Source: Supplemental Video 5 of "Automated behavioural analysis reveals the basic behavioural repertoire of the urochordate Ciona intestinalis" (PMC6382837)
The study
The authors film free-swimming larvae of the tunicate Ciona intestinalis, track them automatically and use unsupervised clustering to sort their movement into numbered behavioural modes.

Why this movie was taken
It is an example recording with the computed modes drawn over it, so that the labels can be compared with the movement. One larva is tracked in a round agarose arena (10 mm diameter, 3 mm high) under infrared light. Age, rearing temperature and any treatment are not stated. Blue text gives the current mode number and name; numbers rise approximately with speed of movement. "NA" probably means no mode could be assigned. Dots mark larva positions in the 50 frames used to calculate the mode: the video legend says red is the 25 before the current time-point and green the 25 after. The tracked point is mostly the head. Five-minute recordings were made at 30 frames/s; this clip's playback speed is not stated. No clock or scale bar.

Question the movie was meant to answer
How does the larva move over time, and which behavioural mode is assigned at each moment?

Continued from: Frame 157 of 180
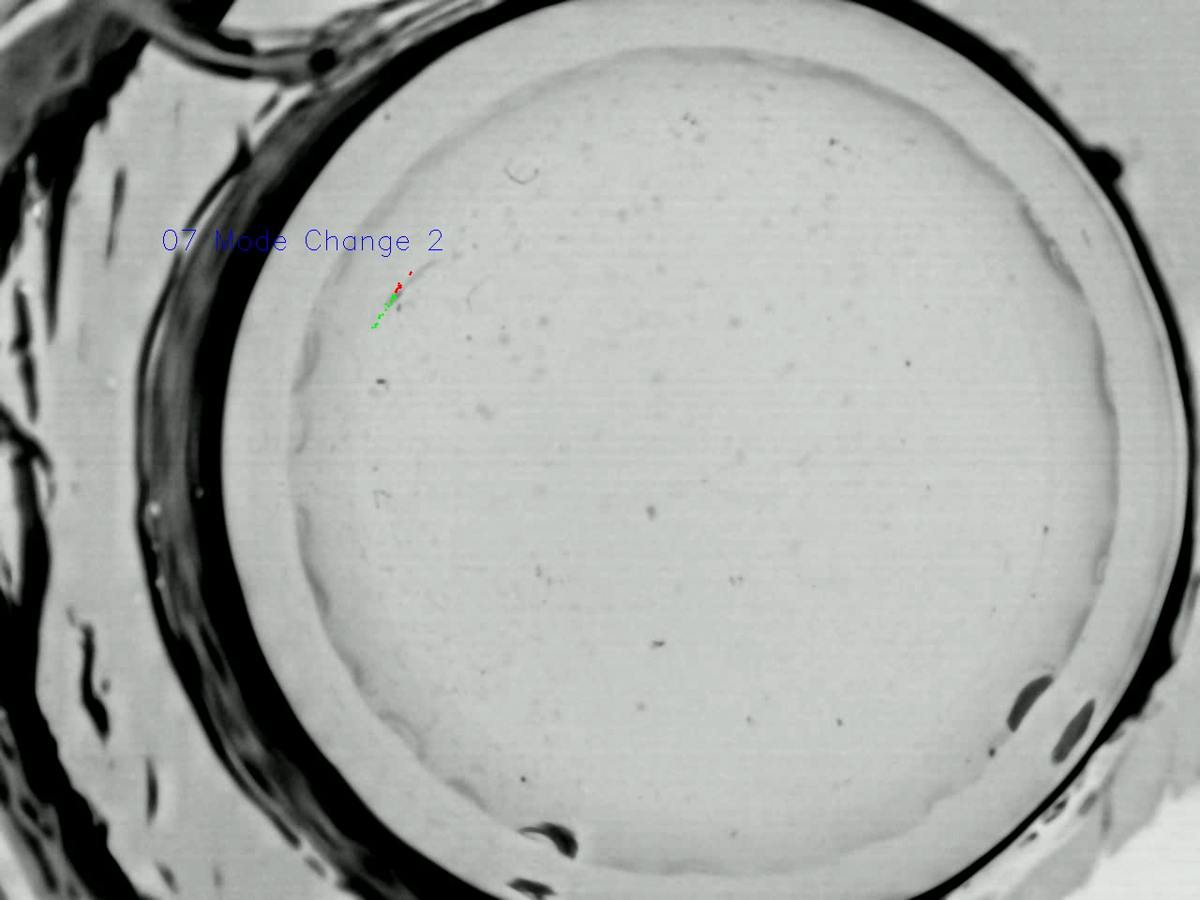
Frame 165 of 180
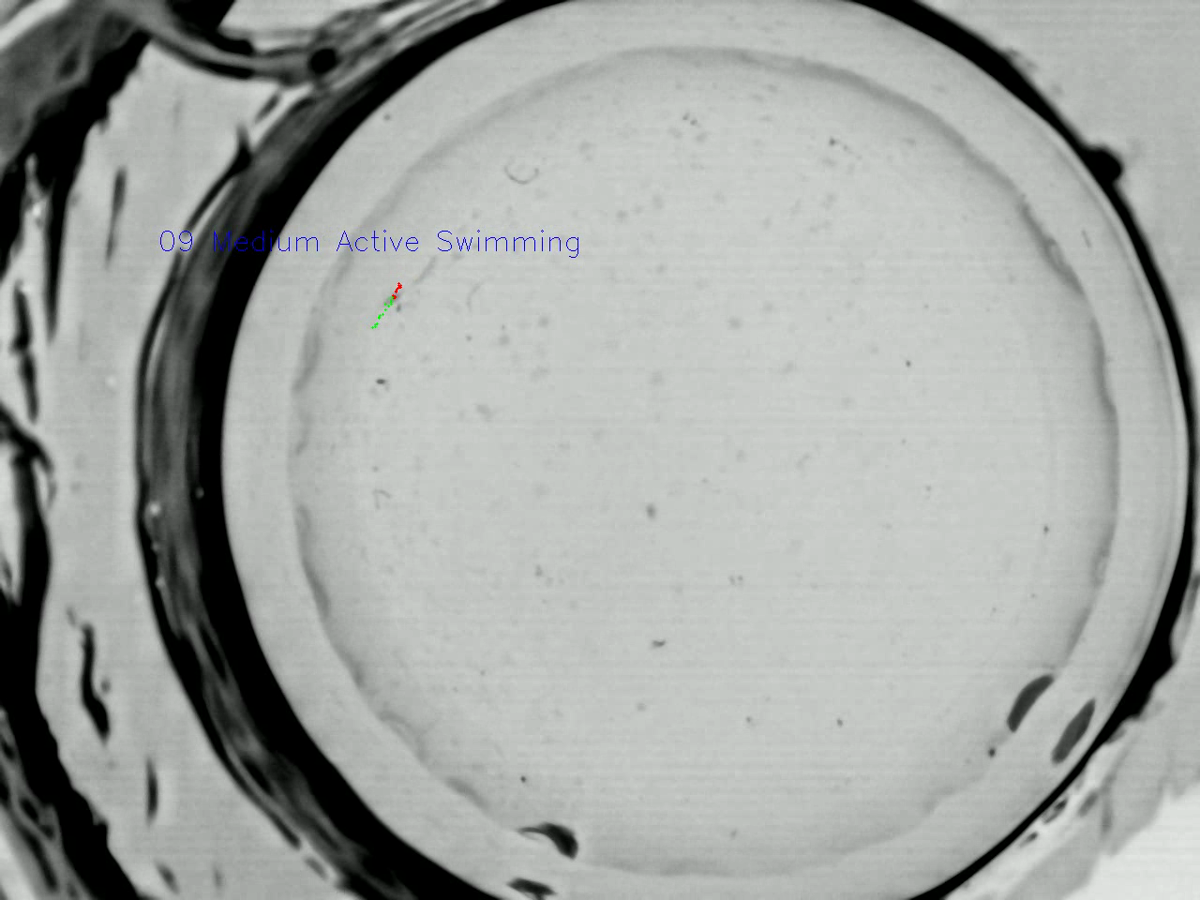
The larva now begins to alternate, with shallow strokes that move it slowly. Its tail bows gently toward the wall, then toward the arena centre, toward the wall again, and slightly back toward the centre by the end, so both muscle bands are taking turns after the one-sided flicks. The bends are smaller than in the first run, and the trunk advances only about 0.1 mm along the old heading in eight frames, well under half the earlier pace of about 1 mm/s. Midway, the front of the body swings briefly toward the wall while the tail bulges toward the centre, then realigns, as expected from recoil. The motor ganglion has probably restored the paired rhythm before the strokes have reached full strength, although faster beats between frames could be missed.

The far end of the upcoming track still has not moved, about 0.4 mm ahead, but fewer positions are plotted each frame, so it says little about where the larva will stop.

The label rises to "Medium Active Swimming" without any surge in speed. Its past track now holds only the pause, the flicks and the creep, so this label does not need a fast approach in its past; a mix of stillness and modest movement is apparently enough.

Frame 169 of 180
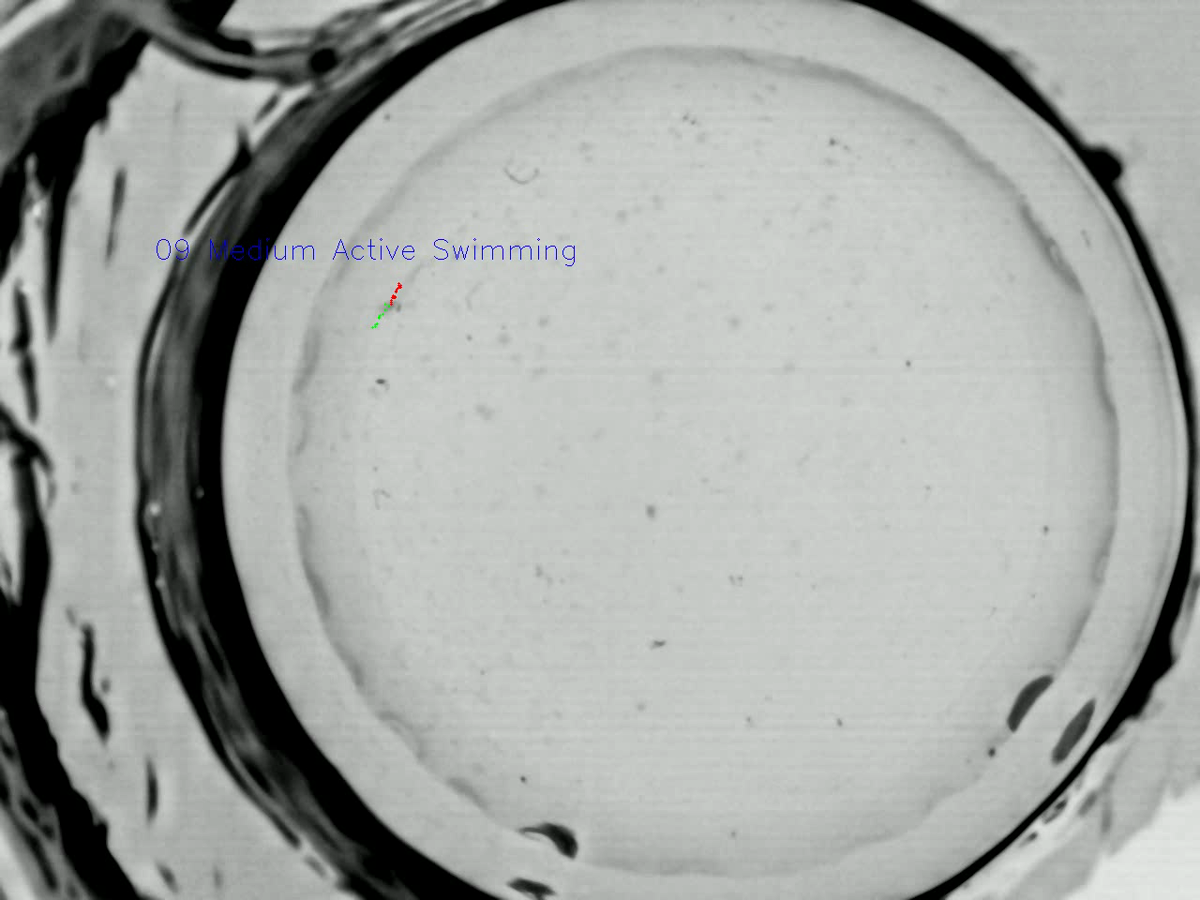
The larva has found more thrust: its trunk advances about 0.1 mm along the old heading in four frames, at roughly 0.6-0.8 mm/s, faster than the preceding creep and approaching its earlier swimming speed. Its tail swings from a slight bulge toward the arena centre to a clear bow toward the wall, then sweeps back through a nearly straight, blurred posture. The strokes are therefore growing deeper and faster while the two muscle bands keep taking turns. Because viscous drag stops so small a body almost at once, the gain in speed probably comes directly from stronger tail strokes, as motor ganglion drive builds up over successive beats.

The far end of the upcoming track has not moved and is now about 0.3 mm ahead, but only about eleven positions remain plotted, so it does not forecast a halt. "Medium Active Swimming" now fits the actual movement better than it did during the creep.

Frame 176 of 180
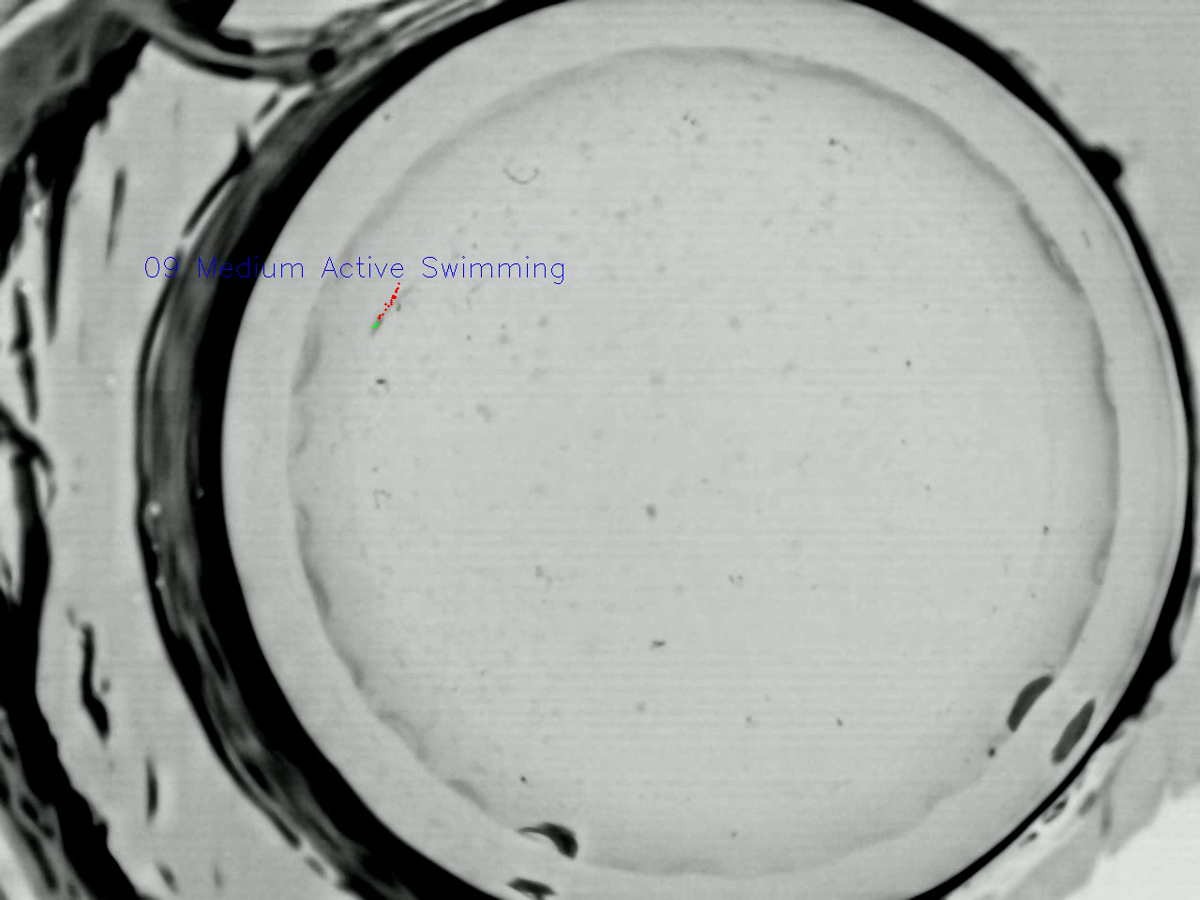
The larva is swimming properly again. Its trunk advances about 0.25 mm along the old heading in seven frames, roughly 1 mm/s, so the tail muscles have regained the thrust of the first bout. The tail bulges toward the arena centre, toward the wall, strongly toward the centre again, and then straightens, reversing within one to three frames as in the first run. Both muscle bands are therefore contracting in turn, and the uneven forward progress, with near-stalls between surges, fits separate strokes and recoil of the head.

From the first weak flick to this pace has taken the better part of a second, passing through one-sided flicks and shallow alternation. The drive in the motor ganglion therefore probably built up over several beats, rather than switching on at full strength.

Only about four upcoming positions remain plotted, close ahead of the trunk, so they cannot forecast a pause. "Medium Active Swimming" probably persists because its window mixes creep and renewed swimming.

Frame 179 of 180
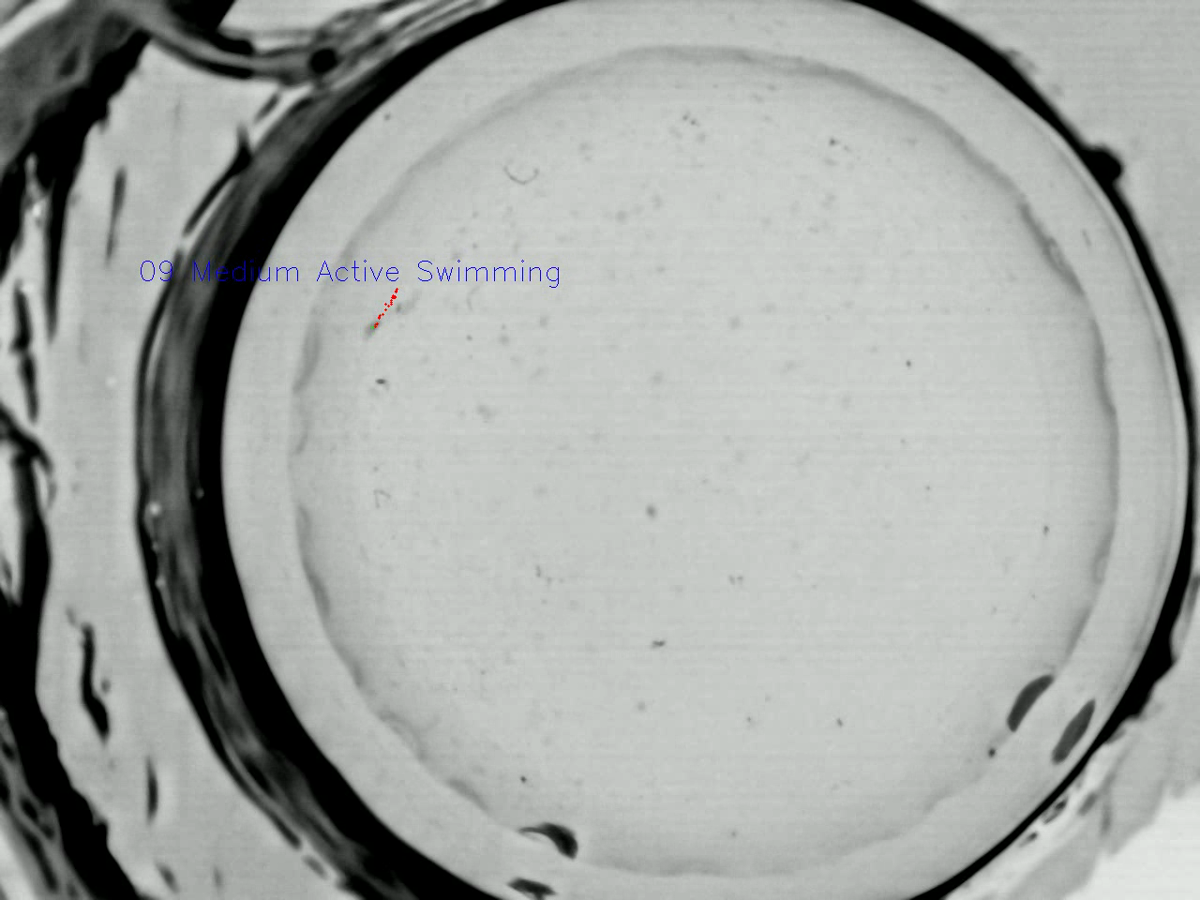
The larva is still beating its tail as the clip nears its end. The tail snaps into a deep hook, bulging toward the arena centre with its tip toward the wall, and in the next frame is already reversing through a wavy line. The trunk swings toward the wall as the hook forms, then realigns with the old heading, for a net gain of about 0.1 mm. This is recoil from a strong stroke by the wall-side muscle band, similar to the flick that helped start this bout, but now it follows a series of alternating strokes. There is no sign that the burst is weakening.

Almost no upcoming positions remain plotted, because fewer frames of the clip are left, so they give no forecast. Only the earlier pause is a demonstrated stop, and how this burst ends is unknown. "Medium Active Swimming" persists, perhaps now computed from positions that are not drawn.

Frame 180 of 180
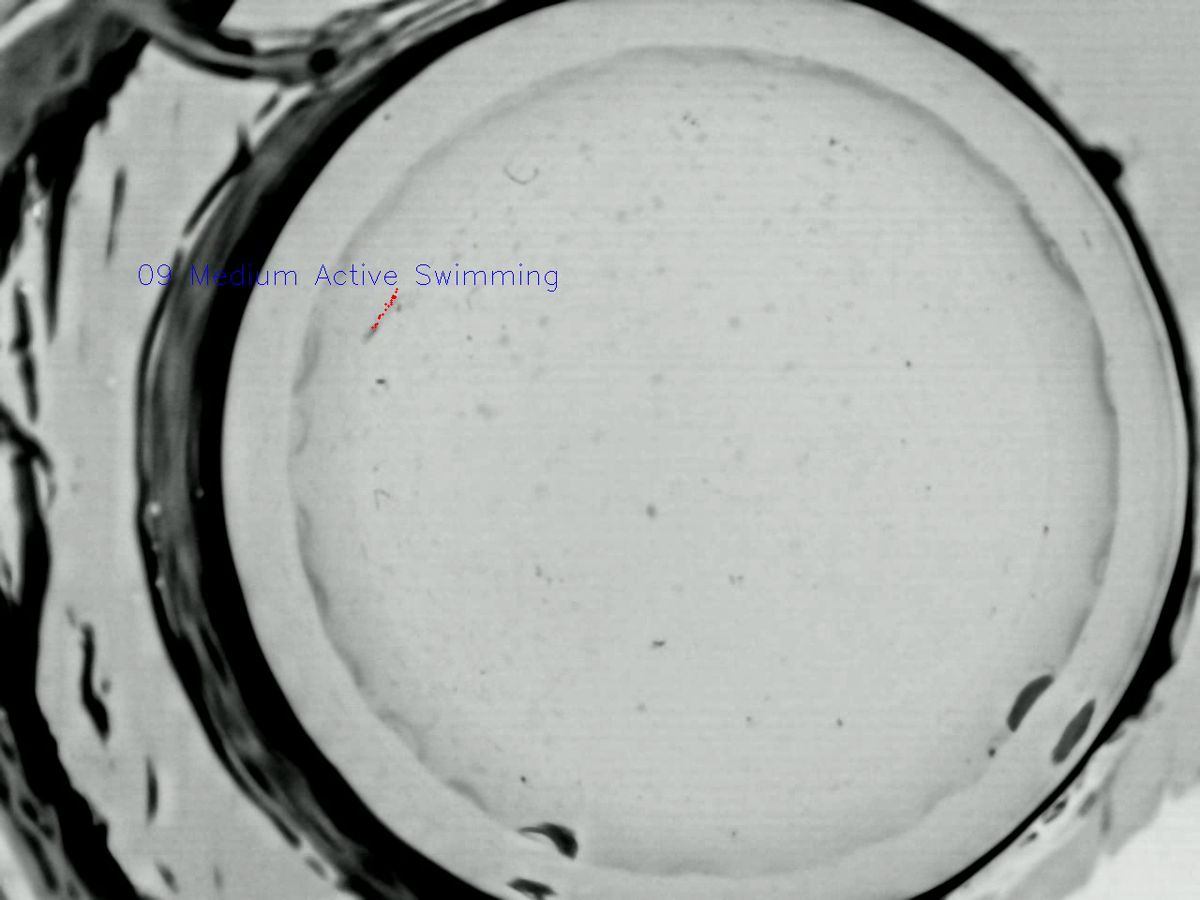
The larva ends the clip still swimming: its trunk advances roughly 0.05 mm along the old heading in this single frame. That is at or above the burst's pace of about 1 mm/s, but one frame may include head recoil, so it is not a measured acceleration. The tail now bows slightly toward the wall, opposite to the hook seen two frames earlier, so the stroke has passed to the other muscle band and motor ganglion drive is probably still on. The trunk is aligned with its course again, which fits the end of that recoil.

No upcoming dots remain, as expected at the last plotted frame. "Medium Active Swimming" nevertheless persists, so it was either carried over or computed from positions not drawn. Across the clip, the larva shows one sustained run with its tail beating to both sides, one pause with the tail at rest, and a restart that passes from one-sided flicks through shallow alternation to full strokes, its end unseen. Whether light, touch or spontaneous activity set these changes cannot be told.

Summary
A Ciona larva swims by bending a notochord-stiffened tail with muscle bands on both sides. From other work, motor ganglion neurons excite these bands and crossed glycinergic inhibition makes them alternate, with beats of roughly 10-40 Hz (PMC2822779). The times below assume the clip keeps the original 30 frames/s. The larva travels almost 5 mm in 6 s. From the first frames to about frame 124 (4.1 s) it swims at about 1 mm/s, its tail bending alternately toward the wall and the arena centre, with at least eight or nine reversals a second readable and probably more missed. Its course curves gently with the arena wall. It then stops within a few frames: the last bend is at frames 123-124, and in frames 126-147 the tail makes no stroke, while the trunk tips slightly in depth and shifts only about 0.1 mm. The restart comes in steps: a slow, one-sided tail flick (frames 148-151, 5 s), a stronger flick to the same side (154-155), shallow bends to both sides with slow creeping (157-165), then full strokes at about 1 mm/s (170-180). It is still swimming at frame 180. The motor drive probably comes in bouts, but no neural activity was recorded.

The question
The movie answers this partly. The movement itself is clear: a sustained run (frames 1-124), a pause of about 0.7 s (126-147) and a stepwise restart (148-180). The assigned modes are NA until frame 25; Fast Active Swimming 1 from 26 and, with brief flips, 2 from 45 to 102; Collision//Deceleration 103-126; Medium Active Swimming 127-135; Mode Change 2 136-160, interrupted by Slow Active Swimming at 146-148; and Medium Active Swimming from 161. The match is loose at transitions. NA covers active swimming, Deceleration appears some 20 frames before the larva slows, and Medium Active Swimming covers a larva whose tail is at rest. Because each label uses past and future positions, it describes a stretch of behaviour rather than the instant. Tracked positions also seem to be missing near the start and for about nine frames of the pause, and the forward dots run out with the clip. One larva cannot validate the modes.

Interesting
First, the larva stops within a few frames but restarts over the better part of a second, with two flicks to the same side before alternation returns. Motor drive might switch off sharply but recruit one side first, with crossed inhibition or the second motor neuron pool engaging later. I am fairly sure of the sequence here, but it is one stop and one restart, and strokes between frames could be missed. High-speed filming of many bouts, with calcium imaging of left and right motor neurons in tethered larvae, would test it.

Second, its course bends with the wall, roughly 0.5-0.9 mm inside it. This could be wall-related guidance, flow near the wall or a fixed left-right thrust bias. My confidence in active guidance is low. Comparing path curvature in larger arenas, in both swimming directions and after papilla ablation, would separate these.

Third, the larva keeps nearly the same heading through the pause, with its tail straightening and its trunk tipping in depth. Passive notochord stiffness and contact with the floor or surface could both preserve its orientation. I am fairly sure of the heading, unsure of the cause. Side-view filming and brief muscle relaxation would help.

